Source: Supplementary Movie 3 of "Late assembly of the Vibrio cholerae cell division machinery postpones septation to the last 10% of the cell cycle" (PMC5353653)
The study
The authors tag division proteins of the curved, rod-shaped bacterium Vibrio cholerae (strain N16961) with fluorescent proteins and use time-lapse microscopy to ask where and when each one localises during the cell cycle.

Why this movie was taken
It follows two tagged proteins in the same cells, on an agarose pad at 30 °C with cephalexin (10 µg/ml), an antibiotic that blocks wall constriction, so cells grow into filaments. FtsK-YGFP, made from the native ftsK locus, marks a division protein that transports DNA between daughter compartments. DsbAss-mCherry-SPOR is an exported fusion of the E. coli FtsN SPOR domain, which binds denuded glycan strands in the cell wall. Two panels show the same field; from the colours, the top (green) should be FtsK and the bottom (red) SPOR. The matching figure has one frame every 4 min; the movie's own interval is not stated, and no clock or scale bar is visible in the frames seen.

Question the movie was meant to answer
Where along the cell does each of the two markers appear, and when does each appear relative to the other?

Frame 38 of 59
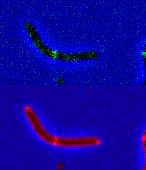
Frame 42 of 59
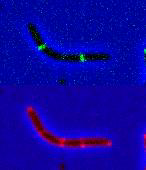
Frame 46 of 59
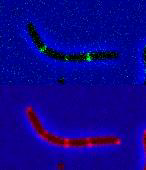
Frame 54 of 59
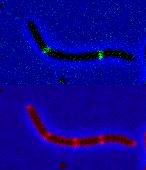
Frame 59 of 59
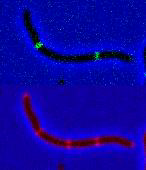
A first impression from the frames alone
SPOR persists as a narrow relic at a division site that FtsK has left. Frames: the SPOR band stays visible and narrow at old midcell for about 19 frames after FtsK has largely gone, while the wall on both sides elongates. Established: SPOR domains bind denuded glycans. Inference: these glycans are slowly degraded and excluded from side-wall insertion, leaving a wall scar that records an abandoned division attempt. Alternatives are another divisome component retaining amidase activity there, or cephalexin-induced aberrant wall that is unusually stable. This matters because SPOR cannot then be read as a marker of an active division site.

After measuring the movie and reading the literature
Division-wall marker outlasts FtsK at a blocked site
In the one drug-blocked cholera filament where it could be tested, a cell-wall marker stayed as a narrow band at the old midpoint for at least 40 minutes after the division protein FtsK could no longer be seen there; whether the rest of the division machinery had also left was not tested.

The deciding test, FtsZ, FtsN or amidases imaged together with SPOR at the old site, is not in these files, and one movie speaks against the site being deserted. The claim I keep is narrow: in 1 of 1 testable filaments, SPOR outlasted detectable FtsK at old midcell.

Filaments of Vibrio cholerae made with cephalexin build one division site at midcell, then two at the quarters. I straightened the Movie 3 cell in each frame and plotted both markers. FtsK at midcell falls from 95-127 units to 22 at frame 40, when the quarter sites light up. It returns once, faintly, at frame 46 and is at background in frames 49-59, 0.7 +/- 0.7. SPOR stays: amplitude relative to the body is 1.05 before and 1.02 at the end, flat from frame 29 on. At 3 min per frame it outlasts the FtsK fall by about 57 min, and the last FtsK by 36-40 min. Raw SPOR falls 30%, with body and poles, so constancy is only relative. The band widens slightly, 5.5 to 6.0 pixels, less than stretching with the wall would give.

A slowly cleared, pole-like patch of wall is the simplest cause. The paper's own images fit: SPOR marks the poles of ftsZ-ts filaments (Fig. 1b), and stays at new poles after drug-free division as FtsK becomes faint or scattered (Supp. Fig. 5b). In Movie 4 HubP remains at old midcell after FtsK goes. The chemistry, turnover and exclusion from growth are untested.

Three results go against the reading. In Movie 2 both FtsK and FtsZ remain at old midcell to the end (Fig. 3c), so FtsK left in only 1 of the 2 other FtsK movies, and a residual ring could maintain SPOR in Movie 3. In Movie 5, SPOR area relative to the body at old midcell falls from about 11 to 6. The frame-46 return hints that the site could still recruit FtsK.

The paper prints the pattern in Fig. 5c at 120 and 147 min but I found no comment on it; text and arrows concern arrival. Its timing of arrival is unaffected. Among papers opened, the nearest follow SPOR proteins at constricting or completed septa. What is left as new is a measured persistence at one uncompleted site: a small new case of a known kind.

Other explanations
(1) Residual divisome (about 40%): FtsK dropped below detection but FtsZ, FtsN or amidases stayed and renewed the ligand. For: in Movie 2 FtsZ and FtsK both remain at old midcell to the end, FtsZ excess about 119 falling to 46-80 (Fig. 3c); the brief FtsK return at frame 46 of Movie 3 suggests the site can still recruit. Against: FtsK is at background in frames 49-59. Not excluded.
(2) Very stable SPOR protein or slow unbinding on an ordinary wall (about 7%): no FRAP.
(3) Artefact (about 3%): bleed-through and YFP bleaching are excluded because the quarter sites are bright in green while old midcell is not; the display black level could hide a trace of FtsK. A bend at midcell is unlikely because the band remains when that stretch is straight.
Cephalexin-made aberrant wall is not exclusive of the best explanation; no drug-free filament exists in this set to separate it.

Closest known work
Nearest: PMC5353653 itself (opened): pattern visible in Fig. 5c without comment; SPOR kept at completed poles (Supp. Fig. 5b, Fig. 1b). What is left as new is only the measured time course of SPOR outlasting FtsK at an uncompleted site. PMC12288456, DigH in E. coli (passages opened): SPOR-GFP reads out denuded glycan and rises when clearance enzymes are missing; differs in that sites are constricting and no divisome departure is followed. PMC9233674 (passages opened): DamX, a SPOR protein, stays at the septum until after membrane fusion in UPEC; differs in that division is completed. PMC6269477 (passages opened): with PBP3 inhibited in E. coli, preseptal synthesis continues and FtsN is present at such sites; differs in species, drug and no follow-up after departure. PMC7822825 (abstract only): S. meliloti SPOR protein RgsS and amidase-processed wall in pole selection. PMC6895207 (abstract only): SPOR binding to denuded glycan.

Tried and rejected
Rejected: bleed-through, YFP bleaching, saturation, repeated frames. FtsK departure as a rule: rejected, it stays in Movie 2 (frames 32 and 35 mistraced and ignored). SPOR constancy as a rule: rejected, it fades in Movie 5. Second cell in Movie 3: FtsK and SPOR travel together until both leave the edge, about frame 43, so no test. Movie 6: frames after 21 mistraced because two cells touch, and no second round. Width test only suggestive; pixel size and PSF unknown. Ten searches found no paper following a SPOR reporter after ring departure; only open PubMed Central is covered, so this absence is weak evidence.

